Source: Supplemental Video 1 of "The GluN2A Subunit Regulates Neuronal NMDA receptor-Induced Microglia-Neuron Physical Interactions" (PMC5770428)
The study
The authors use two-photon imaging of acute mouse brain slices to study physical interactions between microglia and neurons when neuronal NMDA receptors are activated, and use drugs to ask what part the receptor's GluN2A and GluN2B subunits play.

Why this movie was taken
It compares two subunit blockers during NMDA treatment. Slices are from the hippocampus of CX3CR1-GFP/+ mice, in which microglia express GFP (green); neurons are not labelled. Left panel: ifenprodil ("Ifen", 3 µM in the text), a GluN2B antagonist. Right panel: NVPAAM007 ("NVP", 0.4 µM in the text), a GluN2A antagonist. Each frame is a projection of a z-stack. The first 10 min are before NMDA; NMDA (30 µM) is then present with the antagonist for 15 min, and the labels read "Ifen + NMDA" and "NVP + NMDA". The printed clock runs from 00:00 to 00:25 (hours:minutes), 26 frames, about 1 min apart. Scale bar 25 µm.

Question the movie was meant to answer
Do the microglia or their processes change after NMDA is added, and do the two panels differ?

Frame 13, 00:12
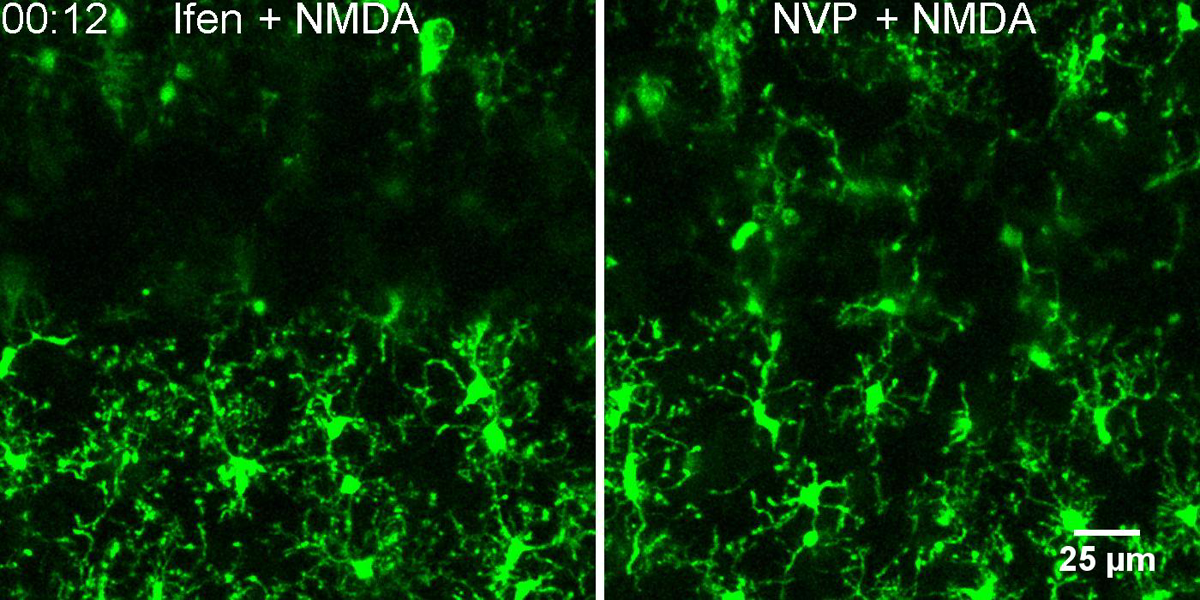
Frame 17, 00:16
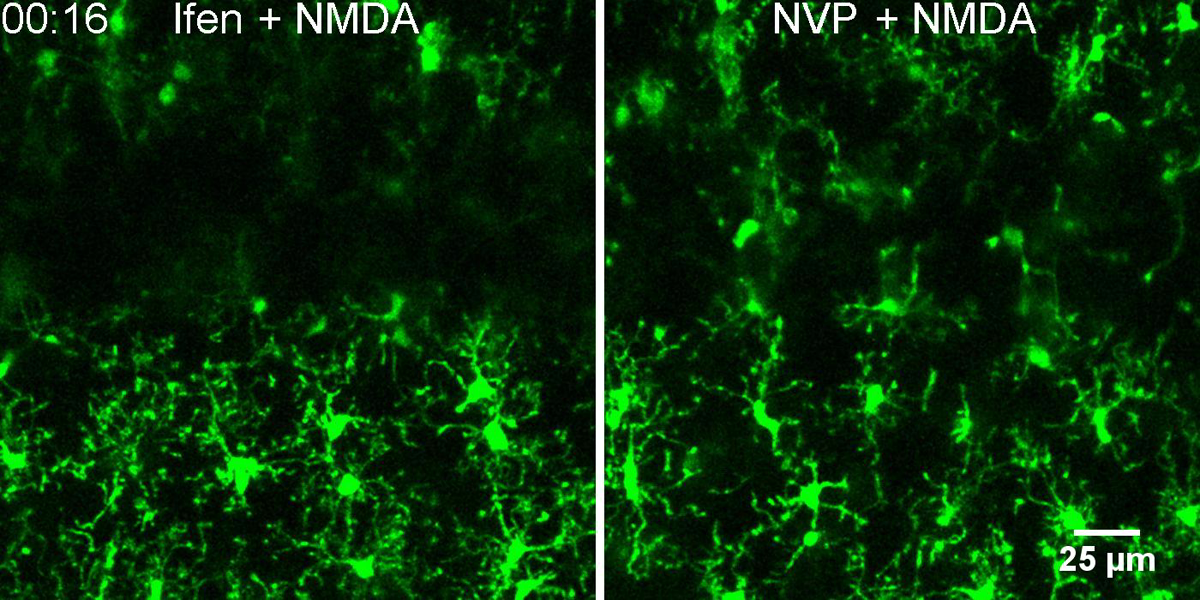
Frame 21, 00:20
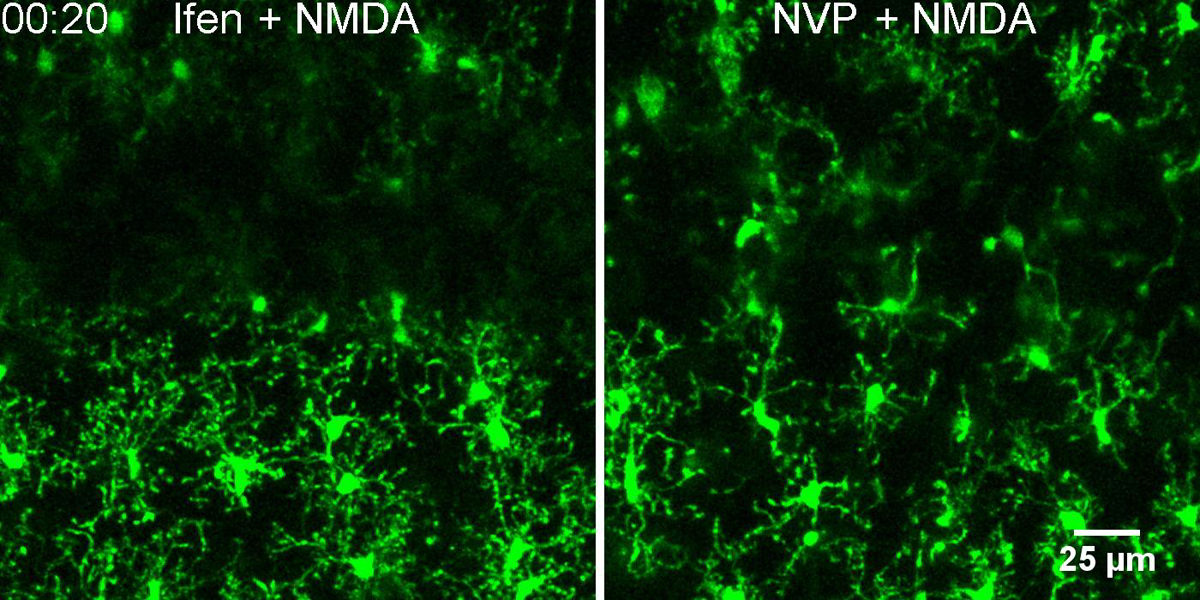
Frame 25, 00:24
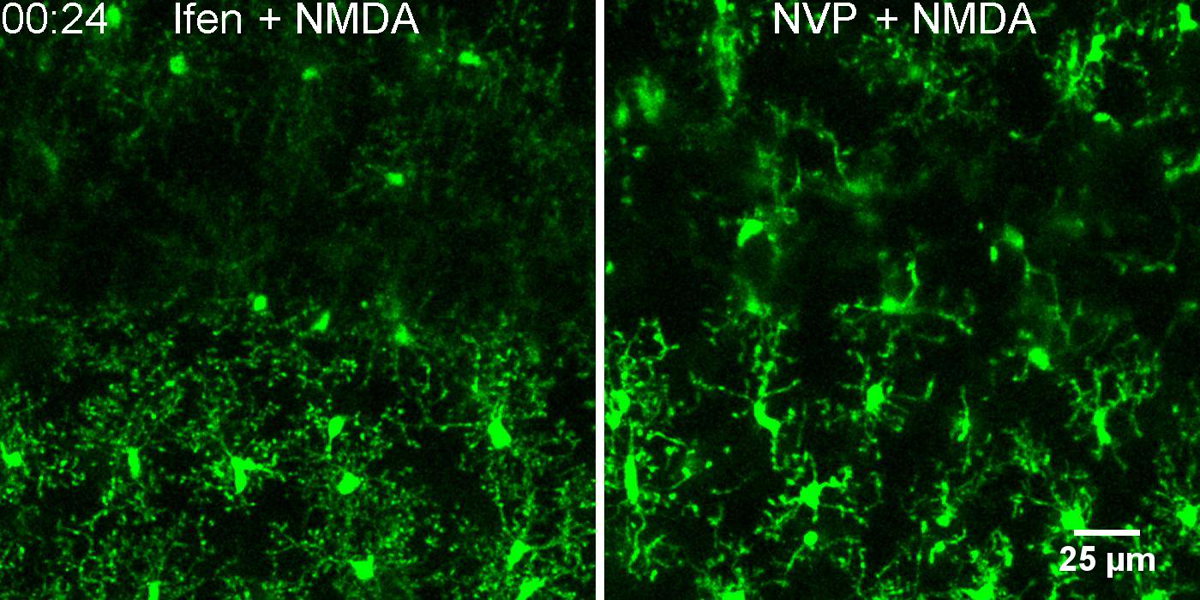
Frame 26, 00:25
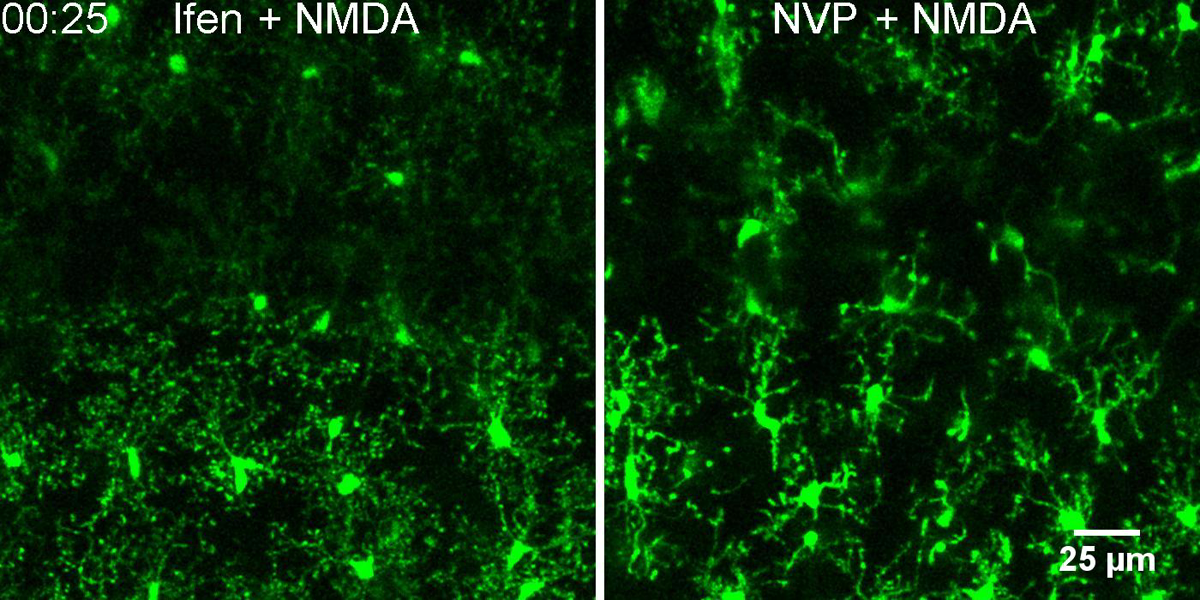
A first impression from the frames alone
Fine microglial puncta enter the process-poor band after NMDA, including far from any visible microglial soma. Seen: the band is nearly empty through the baseline and early NMDA, then fills with fine bright points from about 00:21 to 00:25. Inference: microglia extend fine process tips among neuronal somata, a layer they barely sample at rest, so NMDA would shift surveillance from neuropil toward cell bodies. The alternative is that displacement brought another depth, with its own processes, into the stack.

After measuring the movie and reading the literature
Microglial tips enter the neuron cell-body layer
After the drug NMDA is added, fine tips of the brain's immune cells appear in the layer of nerve-cell bodies that was almost empty before, which is the very effect the source paper measured and reported.

At rest the band of pyramidal cell bodies in this ifenprodil-treated CA1 slice is almost free of microglial processes, and it stays so through baseline and the first minutes of NMDA: 6-14 fine spots in each of frames 1-17. From about frame 19-21 it fills, reaching 92 spots and 1.54 times baseline brightness. The spots recur between frames more than chance (41-45% against 5%), though more than half do not recur. The first reader's observation is right. Its phrase about distance from somata adds nothing, since random points are equally far away.

The limits come first. A projection cannot say which depth a spot came from or which cell it belongs to; neurons are unlabelled; purine signalling is not tested here. The slice also moves in depth over the same minutes: one bright cell fades, two others appear, and 9 of 31 baseline blobs are lost. Some puncta were probably carried in. Blob loss is also high (25-36%) in 4 of the 6 panels that fill, against 3-17% in the comparison panels.

Movement is nevertheless unlikely to be the whole cause. Measured the same way, the band fills in 6 of 6 adult CA1 panels given 15 minutes of NMDA or glutamate, across six movies, and not in 5 of 6 comparison panels: NVP, two P7, 4-minute NMDA and one dentate panel. The exception is the other dentate panel, 16 to 36 spots. In the one-month slice of Video 2 the count goes from 67 to 184 with 0 of 35 blobs lost. Process extension into stratum pyramidale is therefore the best explanation, with a contribution from displacement in this slice. Whether sampling shifts away from neuropil is unsettled: radiatum spots increase while its brightness falls at the end.

This is the source paper's own central result. Figure 2a shows what looks like this slice with the layer outlined and a legend pointing to the extending processes; Figure 2b plots the index climbing to about 2 with ifenprodil and flat with NVP, and its insert shows tips on a labelled neuron. The Methods define the index as area in the cell-body layer, with registration in x-y only. Figures 3-5 plot age, layer and region. The paper credits the discovery and its P2Y12 dependence to 2014 studies that I could not open.

Only a caveat is left: depth movement in the representative ifenprodil slice may inflate its apparent response.

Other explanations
1) Depth displacement alone, about 13%. For: displacement is seen here and overlaps the filling in time. Against: V2 fills 67 to 184 with 0 of 35 blobs lost, and filling follows age, region and exposure in 11 of 12 panels. As a partial contributor in this slice: about 70%; its share cannot be measured from a projection. 2) Detector gain or display scaling, about 1%: SR median stable, NVP band flat. 3) Noise or compression, <1%: recurrence 41-45% against 5%. 4) Processes of the one in-band soma only, <1%: 4.9x without that part of the band and 24 of 28 tiles gain.

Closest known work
Nearest: PMC5770428 (source, opened): same drug, layer, time course and apparently the same slice, plotted as its main result. Nothing biological is left as new; only the depth-shift caveat is not discussed there. PMC5237828 (opened, passages): describes process extension after glutamate or NMDA as global, immediate and NMDA- and P2Y12-dependent, crediting Eyo 2014 and Dissing-Olesen 2014; it studies convergence events, not SP filling. PMC4916329 (opened, passages): processes go to swollen axons of overactive cortical neurons; different target and trigger. PMC3398896 (abstract opening only): microglial cells accumulate in the pyramidal layer days after NMDA; whole-cell migration. Eyo 2014 and Dissing-Olesen 2014 not read: ids tried from memory did not open.

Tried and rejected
Gain change; noise; 'far from soma' as a feature (equal to random); single-cell origin. My first claim that SR spot counts argue against a neuropil-to-soma shift is withdrawn: SR brightness and bright area fall at the end. My first claim that somata are stable when the band fills is narrowed to 2 of 6 panels. Frame-to-frame correlation missed the depth change, so soma traces and blob loss were used. The blob test is coarse: it counts clustered processes as well as somata, and gives 6 of 16 new in the non-filling V2 P7 panel.

